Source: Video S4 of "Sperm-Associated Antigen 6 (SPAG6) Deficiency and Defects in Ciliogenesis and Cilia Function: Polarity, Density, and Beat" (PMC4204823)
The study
SPAG6 is a protein of the central apparatus of the "9+2" axoneme, the microtubule core of motile cilia and flagella. The authors compare cilia and ciliated cells of the trachea and brain in wild-type mice and mice lacking Spag6, using video microscopy, electron microscopy and tissue staining.

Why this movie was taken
It shows trachea from a Spag6 knockout mouse; a companion movie shows wild-type. Tracheas came from three-week-old mice. Pieces were placed luminal side down on a coverslip in 37°C PBS with some drops of blood, so that blood cells serve as visible particles near the ciliated surface. Single panel, differential interference contrast, 100x oil objective, colour camera, no fluorescent marker. Recorded at 30 frames per second and shown in real time; no clock or scale bar is given. The overlaid text was added by the authors; the arrow marks blood cells.

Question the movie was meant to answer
How do blood cells next to the knockout tracheal epithelium behave over time, and is there any flow along the surface?

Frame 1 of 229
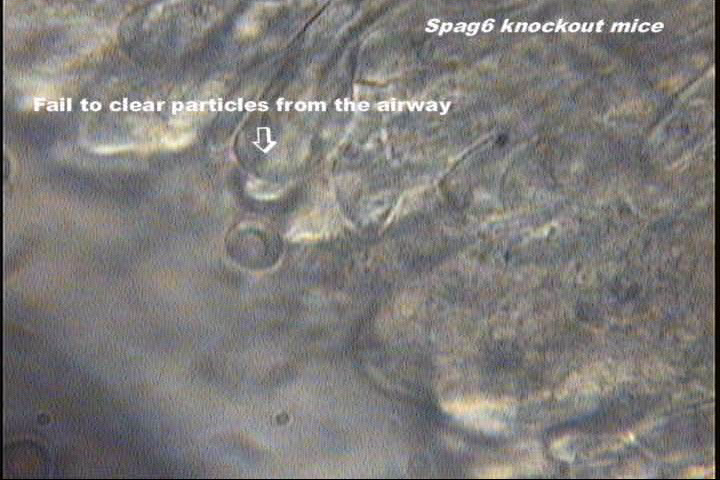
This is the lining of a mouse airway, a sheet of epithelium in which multiciliated cells stand among secretory cells. Each multiciliated cell normally carries a brush of motile cilia whose dynein arms slide the outer doublet microtubules. The central apparatus, acting through the radial spokes, helps regulate that sliding so it becomes a regular bend. When neighbouring cilia beat in a coordinated way and cells share a common orientation, the surface drives a directional current that carries mucus and particles toward the throat. This animal lacks SPAG6, a central apparatus protein, so the experiment asks whether the epithelium can still move fluid, using blood cells as tracers.

At the start, a disc-shaped cell with a paler centre, most likely an erythrocyte, lies in the fluid right against the tissue margin, just below the rounded fold at the arrow. Beside it the epithelium bears a brush of fine, hair-like processes that fans toward the cell, almost certainly cilia, and similar fine streaks lie under the neighbouring fold. The knockout therefore still builds cilia here, and the erythrocyte is close enough to feel them. Other cells lie partly in view farther out, a faint small round body floats off the lower fold, and a few much smaller particles sit in the open fluid. The caption announces failed clearance, but one still frame cannot show beating, flow or adhesion; the test is whether the cilia move and whether these cells travel.

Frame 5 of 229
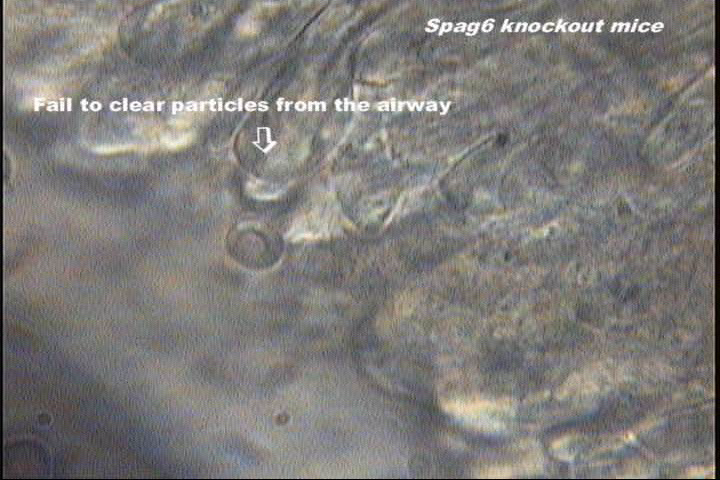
The cilia beside the erythrocyte are probably already moving, yet the cell is not carried along the surface. Fine streaks in the brush and under the neighbouring fold change position while the tissue outlines hold, and the erythrocyte keeps its place against the margin. This is a very brief test: the first three frames are one held image, so less than 0.1 s of real movement is shown. In submerged mouse trachea, other workers measured unstimulated cilia beating about 9 times a second and beads carried at roughly 40-50 µm/s [PMC2654158]. Flow like that would have moved a free cell by about half its diameter or less here.

The two small particles in the open fluid also hold position. That alone says little, because they may be stuck to the glass or lie beyond the ciliary layer. So short an interval cannot exclude slow or intermittent transport.

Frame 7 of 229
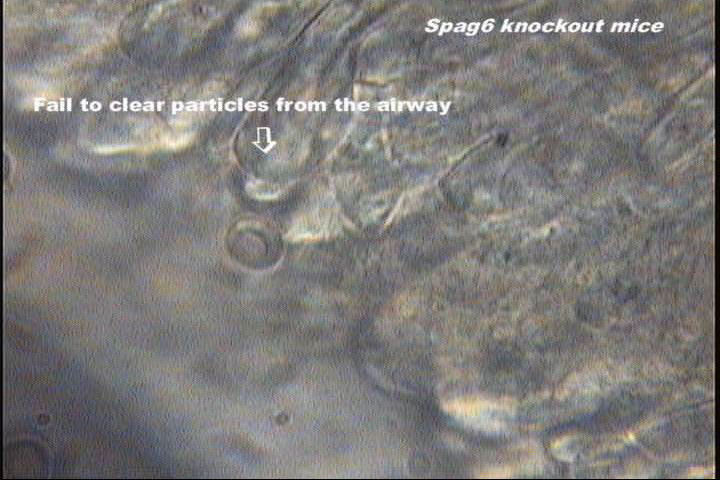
The knockout cilia keep moving without pushing the erythrocyte along: over these further 0.07 s the cell stays against the epithelial margin, neither sliding nor tumbling. Hair-like streaks in the brush beside it and under the next fold take up new positions from one frame to the next. The rounded folds around them do not shift, so this is movement of the processes themselves rather than of the tissue. An interval this short spans less than one stroke at ordinary beat rates, so it cannot show rhythm. Weak or poorly aimed strokes could leave the cell in place, and so could adhesion of the cell to the tissue.

The two small particles also stay fixed. I treated them earlier as possible tracers, but freely suspended bodies about a micrometre across should jitter by a few tenths of a micrometre from thermal motion alone, so they are more likely attached to the glass or outside the sample.

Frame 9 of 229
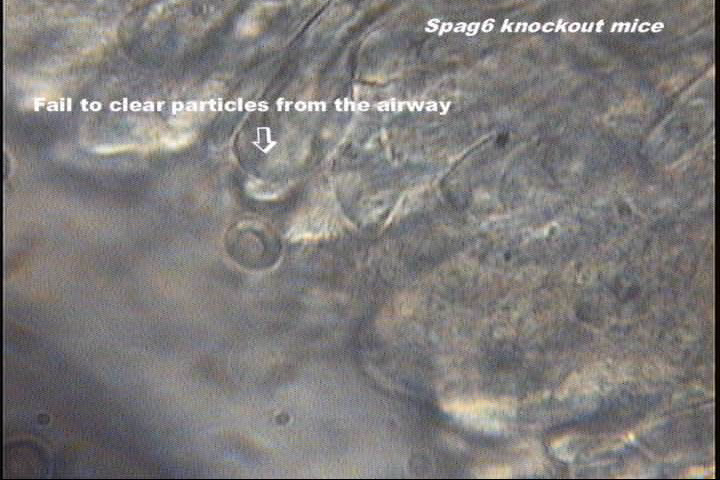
The knockout epithelium moves its cilia but still does not carry the erythrocyte, which remains beside the same fold. A more local yardstick than published bead speeds is the companion wild-type recording at the same magnification, where the fastest blood cell I could follow travels about 3.5 µm/s. At that pace a free cell here would have moved about 0.7 µm since the movie began to run, only a tenth of its diameter, so the absence of movement carries little weight yet.

The cell cut off by the margin of the view, just off the outermost fold, has begun to edge outward by about a tenth of a micrometre, too little to call drift. The paler centre of the erythrocyte looks smaller and more sharply ringed while its outline barely changes. Slight tilting in place or a small focus change could do this, and it need not come from a ciliary push.

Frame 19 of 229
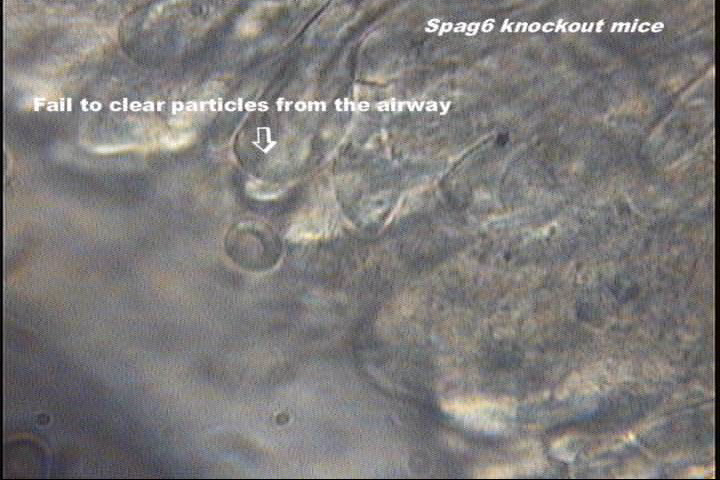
The fluid beside the knockout epithelium is beginning to creep, although the erythrocyte is not carried with it. The cell cut off at the margin of the view retreats outward by about a quarter of a micrometre in 0.33 s, the probable blood cell far out in the lumen shifts a similar distance the same way, and the faint round body off the lower fold moves by about 0.2 µm. Each step alone is within reach of thermal motion, so it is the shared direction of the two outer cells that deserves watching.

The erythrocyte stays beside the same fold after 0.6 s, in which the fastest cell of the companion wild-type movie would have covered about 2 µm. The brush next to it keeps flickering while the surrounding tissue does not, so stopped cilia are not the explanation. The erythrocyte's inner ring opens into an off-centre crescent inside a steady outline, as a slight tilt or membrane flicker would give.

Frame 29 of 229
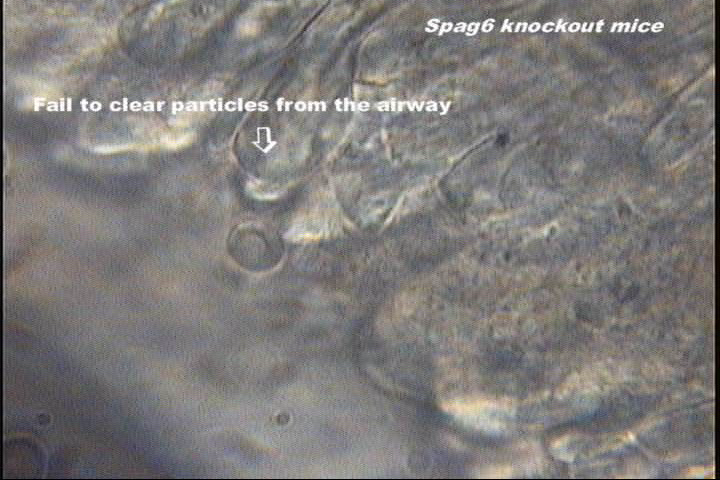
Cells out in the lumen keep creeping away from the epithelium while the erythrocyte beside the beating brush stays behind. In this third of a second the cell at the margin of the view retreats another quarter of a micrometre, and the probable blood cell far out moves about 0.35 µm the same way, so both now travel near 1 µm/s. The faint body off the lower fold steps by about 0.2 µm. The tissue itself does not move, so this is fluid or settling cells rather than a shift of the whole view.

The erythrocyte moves by only about 0.1 µm, toward the neighbouring tissue and against the drift of the others. That is no more than thermal motion would give, and it suggests something holds the cell or shelters it from the current. Its inner ring keeps changing shape without a trend, which fits slight tilting in place.

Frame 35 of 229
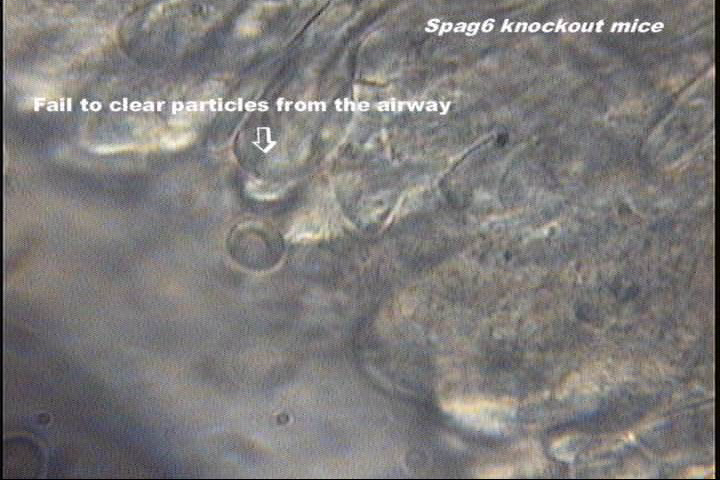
The cilia by the erythrocyte keep working, but they drive no transport of this cell. It creeps another 0.06 µm or so toward the tissue, continuing its earlier small shift, and it trembles by a few hundredths of a micrometre while the folds beside it stay still. That tremble means the cell is not rigidly glued down. Thermal motion of a loosely tethered cell would look the same as faint ciliary nudging, so I cannot say which it is.

The cell at the margin of the view goes on retreating outward, by about a quarter of a micrometre in 0.2 s, and the faint body off the lower fold moves about 0.3 µm farther from the tissue. Slow movement of free cells at around 1 µm/s next to a cell that stays put favours a tether or a sheltered pocket over completely still fluid.

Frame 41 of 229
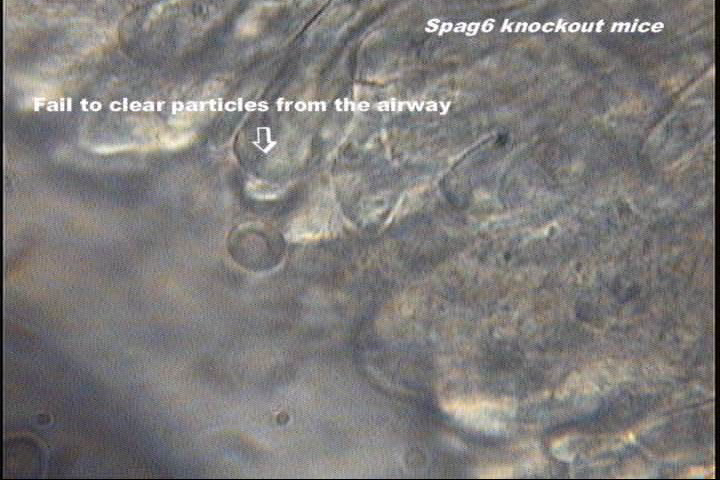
A cell slips out of reach while the erythrocyte stays: the cell at the margin of the view has by now almost left it, having retreated about 1 µm since the start. Its speed, near 0.8 µm/s, is several times below the fastest blood cell in the companion wild-type movie, but it is real displacement and shows that the lumen is not at rest. The faint body off the lower fold moves another 0.15-0.2 µm away from the tissue, while the probable blood cell far out pauses.

The erythrocyte remains beside the same fold after 1.3 s and sits about 0.25 µm closer to the tissue than at the start. Its outline stays round, but the shear from so slow a current would be too weak to deform a tethered red cell visibly. Cilia in the brush beside it and under the next fold still change position from frame to frame, so feeble, badly coordinated or misdirected beating is a better explanation than immotile cilia.

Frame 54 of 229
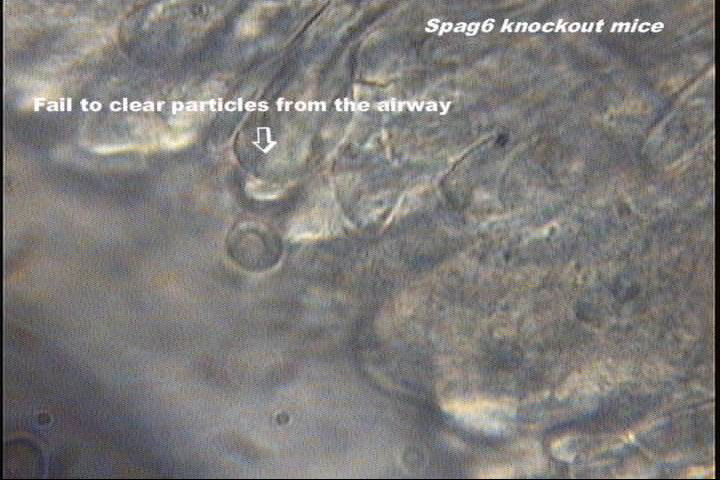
The cilia beat, and one cell has now been lost from view: the cell at the margin disappears outward during this interval. The faint body off the lower fold drifts another 0.3 µm away from the tissue, making a little over 1 µm since the start. The erythrocyte does not follow. It moves back by about 0.1 µm from the tissue, as a settled or flexibly tethered cell wandering about one place would do.

The probable blood cell far out holds its place here after its earlier shift, so the creeping is neither uniform nor steady. By 1.8 s the fastest wild-type cell of the companion movie would have travelled about 6 µm, about one erythrocyte diameter. Streaks under the neighbouring fold flicker faster, around 7 times a second, than the brush beside the erythrocyte, around 5. Neighbouring tufts that keep different rhythms would not add up to a strong current, although at this frame rate faster strokes could be misjudged.

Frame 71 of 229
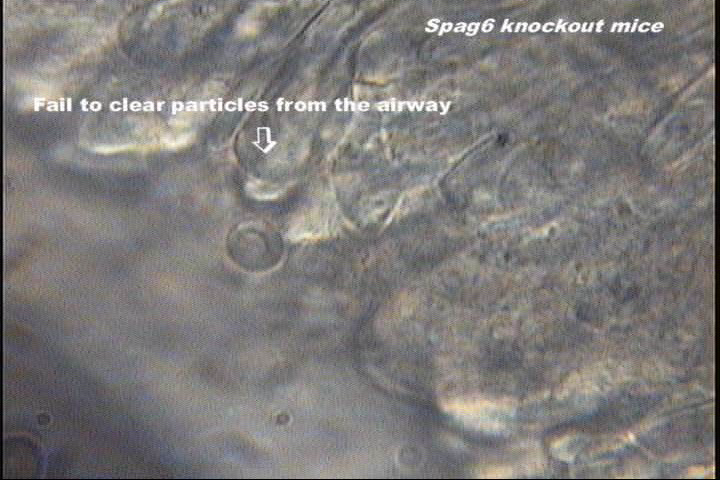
The knockout epithelium beats but still fails to clear the erythrocyte, which hardly moves in this interval and remains beside the same fold at 2.33 s. The fastest cell in the companion wild-type movie would have gone about 8 µm in that time, more than one cell diameter, so the contrast is now meaningful.

The faint body off the lower fold does move, about 0.4 µm farther from the tissue in 0.57 s, and the probable blood cell far out may shift by 0.2 µm the same way. Free bodies therefore creep at well under 1 µm/s while the cell next to the brush stays. It may be caught on the tissue, or the strokes beside it may cancel. The brush and the neighbouring tuft keep flickering, whereas the tissue between them is still. The erythrocyte's inner ring changes as before.

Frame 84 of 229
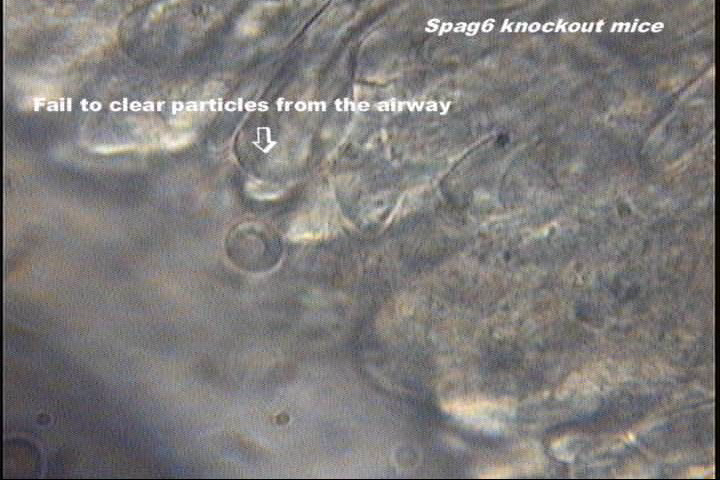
The fluid off the lower fold speeds up briefly: the faint round body travels about 0.5 µm away from the tissue in 0.43 s, a little over 1 µm/s. This is its fastest run so far, and it brings the total since the start to nearly 2 µm, always outward from the fold. Cilia lining that fold are in motion, so a feeble ciliary current is a fair candidate, but settling or convection in the chamber could carry the body too.

The erythrocyte remains beside its own fold and sits only about 0.15 µm farther from it. By 2.8 s the fastest wild-type cell of the companion movie would have covered nearly 10 µm. The two small particles show no thermal jitter at all, which strengthens my suspicion that they are fixed to the glass or lie outside the sample and are poor tracers.

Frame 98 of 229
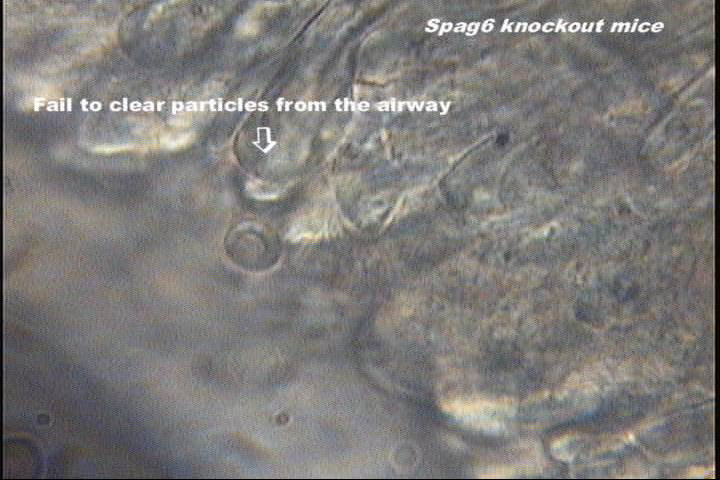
The creeping pauses while the cilia do not. The faint round body off the lower fold hardly moves in nearly half a second, right after its fastest run, and the probable blood cell far out also holds. The brush and the tuft under the neighbouring fold keep flickering at the same level, so the pause does not come from cilia stopping. A drift that starts and stops over steady beating fits weak, poorly coordinated pumping, but an unsteady chamber current or thermal wandering added to a slow drift would look alike.

The erythrocyte stays beside the same fold, moving by about 0.15 µm. By 3.2 s the fastest wild-type cell of the companion movie would have gone about 11 µm, nearly two erythrocyte diameters, so the knockout surface is plainly not moving this cell.

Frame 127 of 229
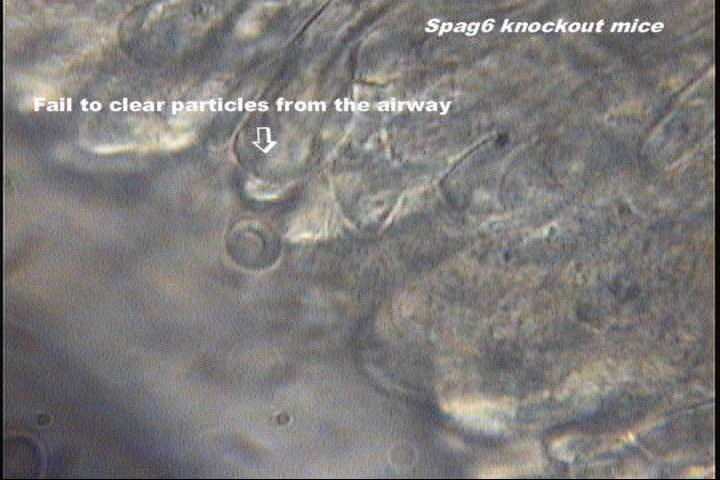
The knockout epithelium keeps beating without clearing the erythrocyte. The brush beside the cell flickers around 5 times a second, the tuft under the neighbouring fold around 7, and the edge of the lower fold around 5, so movement persists but the tufts do not share one rhythm. That fits cilia which have lost a coordinating influence of the central apparatus or a common orientation. The frame rate is too low to exclude faster strokes.

The faint round body creeps about 0.35 µm farther from the lower fold in nearly a second, slower than before, and the probable blood cell far out is almost still. The erythrocyte moves by less than 0.2 µm and stays beside the same fold, when the fastest wild-type cell of the companion movie would have travelled about 15 µm in 4.2 s. Its inner ring changes again within a stable round outline.

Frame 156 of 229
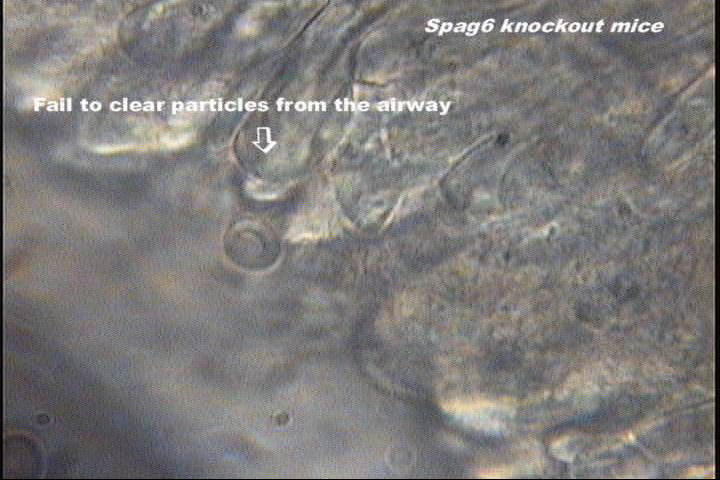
The cilia go on beating and the erythrocyte goes on staying: it moves by about 0.1 µm in nearly a second and is still beside the same fold at 5.2 s. The fastest wild-type cell of the companion movie would have passed it by about 18 µm, almost three erythrocyte diameters.

The faint round body off the lower fold creeps another 0.3-0.4 µm outward, making about 2.5 µm since the start. Thermal wandering of a body this size could produce nearly that much over 5 s, but it would not hold one general direction so well, so slow drift is the better reading. The erythrocyte does not share it and wanders less than a free cell of its size should over this time, which points to a tether or a sheltering pocket in the fold. Its inner ring again opens into a crescent, as if the cell tilts in place.

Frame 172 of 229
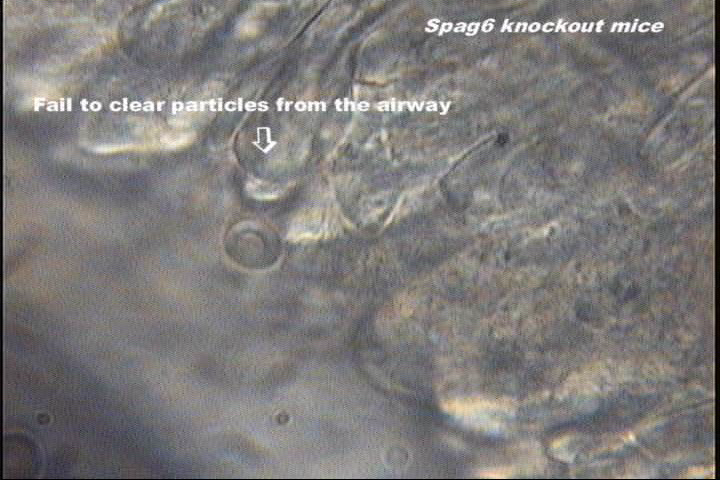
The slow drift off the lower fold picks up again while the erythrocyte stays. The faint round body moves about 0.4 µm farther from the tissue in 0.53 s, most of it near the end of the interval, for a total of nearly 3 µm since the start. At this rate, around 0.7 µm/s, it travels several times slower than the fastest cell of the companion wild-type movie, although not so much slower than the most sluggish cell there.

The erythrocyte shifts by less than 0.1 µm and remains beside its fold at 5.7 s. The cilia in the brush next to it still change position in every frame, so failed clearance here means strokes that achieve little at this cell rather than an absence of strokes. Whether that is because they are weak and disordered or because the cell is held cannot be told from this view.

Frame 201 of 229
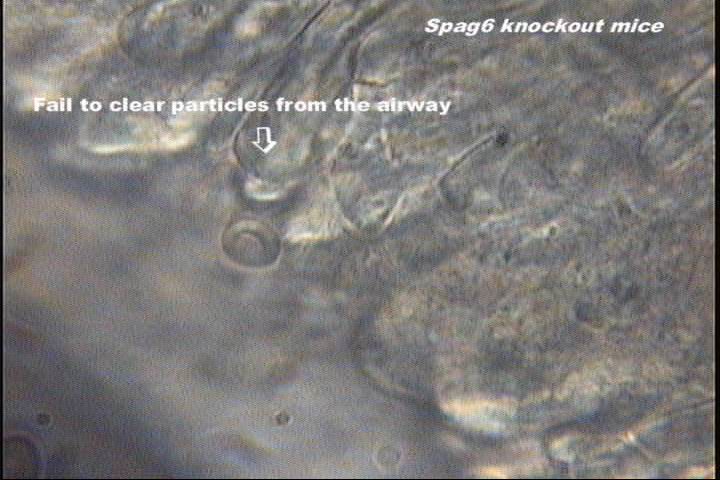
The fluid beside the lower fold now creeps visibly: the faint round body travels about 1 µm away from the tissue in 0.97 s, its longest sustained run, and has gone nearly 4 µm since the start. The direction has held throughout, so thermal wandering alone is no longer a good explanation. Settling, convection and feeble pumping by the beating cilia could each move it at this speed, which is about a third of that of the fastest cell in the companion wild-type movie.

The erythrocyte shifts about 0.2 µm the same way, and its outline narrows slightly in one axis while the inner ring opens into a crescent, as if the cell tilts in place. It may be yielding to the same slow current on a flexible hold. It still lies beside the same fold after 6.7 s, so this is not clearance. The brush next to it keeps flickering as before.

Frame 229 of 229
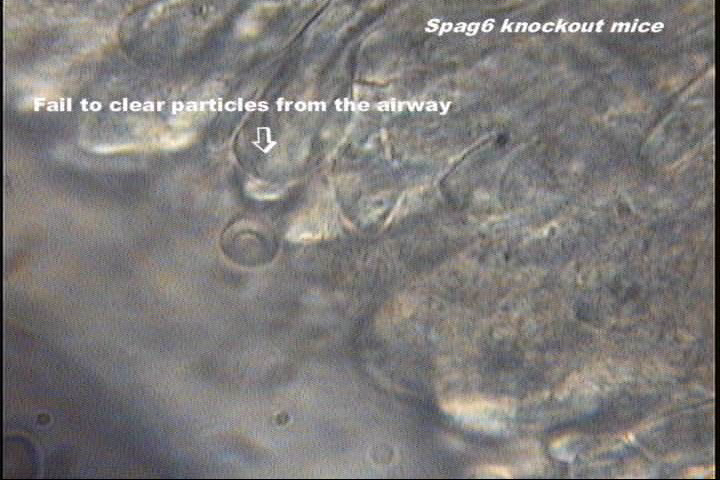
The knockout epithelium ends the recording with its cilia still beating and the erythrocyte uncleared. The cell shifts another 0.2-0.25 µm outward, about 0.5 µm in all, and still lies beside the same fold after 7.6 s. The fastest blood cell of the companion wild-type movie would have travelled about 27 µm, four erythrocyte diameters.

The faint round body off the lower fold creeps about 0.7 µm farther from the tissue in 0.93 s, bringing its total to about 4.6 µm, an average near 0.6 µm/s. Its rim looks broader and paler than at the start, so it may be changing depth, which would fit settling as well as feeble ciliary flow. The result fits SPAG6 loss leaving cilia that move but drive little useful flow. Strokes that are weak, out of step or misdirected could each do this, and the view cannot separate them. The erythrocyte may also be held by the tissue, so its own stillness cannot be blamed on the cilia alone.

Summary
In healthy trachea, multiciliated cells beat in coordinated, aligned strokes that drive fluid and particles toward the throat. SPAG6 belongs to the central apparatus, which helps regulate dynein-driven sliding into a useful bend. In this knockout trachea the cilia are present and they move: a brush beside the erythrocyte, a tuft under the neighbouring fold and the edges of the lower folds flicker throughout, at roughly 4-9 times a second, while the tissue around them is still. Neighbouring tufts do not share one rhythm, although 30 frames per second could misjudge faster strokes. The erythrocyte next to the brush nevertheless stays beside the same fold for all 7.6 s.

Taking the erythrocyte as about 6.5 µm across, it shifts about 0.5 µm in total, mostly late, and tilts slightly. Freer bodies do creep. A faint round body off the lower fold travels about 4.6 µm (0.6 µm/s, with pauses and runs near 1 µm/s). A cell at the margin of the view retreats about 1 µm and leaves by about 1.7 s, and a probable blood cell far out shifts a little over 1 µm, mostly in the first second. All three move in the same general direction. In the companion wild-type movie the fastest cell I could follow moves about 3.5 µm/s and a slower one about 0.7-1.4 µm/s, so the knockout creep is several times below the fastest wild-type transport but overlaps the slowest. Beads over submerged mouse trachea have been measured at about 40-50 µm/s [PMC2654158], a different preparation.

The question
Largely answered. The blood cell next to the epithelium is not cleared: it remains beside the same fold in frames 1, 19, 54, 127 and 229. Rapid surface flow is absent here. Slow motion is present, from the faint body across the whole movie and the cell that leaves the view between frames 1 and 54, but its source is unknown: feeble ciliary pumping, settling or convection. The failure is not explained by missing or stopped cilia, because cilia beat right beside the uncleared cell. The erythrocyte may be tethered, and the two motionless small particles are poor tracers. Linking the failure to SPAG6 loss rests on one tissue piece per genotype shown.

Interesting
1. Beating without clearance. The cilia move, but neighbouring tufts appear to keep different rhythms, and the authors' caption to their companion knockout movie describes slow, largely uncoordinated beating in opposing directions. I am confident that the cilia move, less so of the rhythms. High-speed imaging of the margin with stroke-direction maps, and electron microscopy of basal foot orientation, would separate weak strokes from misaligned ones.

2. Slow, shared drift away from the tissue, weakly joined by the erythrocyte at the end. I am fairly confident of the motion but not of its cause. Tracking many beads at several depths, with and without dynein inhibition, and beside ciliary-dead tissue, would tell ciliary pumping from settling or convection.

3. The erythrocyte trembles by a few hundredths of a micrometre and tilts, yet wanders less than a free cell should, as if held flexibly, perhaps by mucus or in a sheltered pocket. Its tremble shows no clear link to the nearby beating. My confidence is moderate that it is held and low about how. Gentle applied flow or an optical trap would test tethering, and mucin staining would test its source.

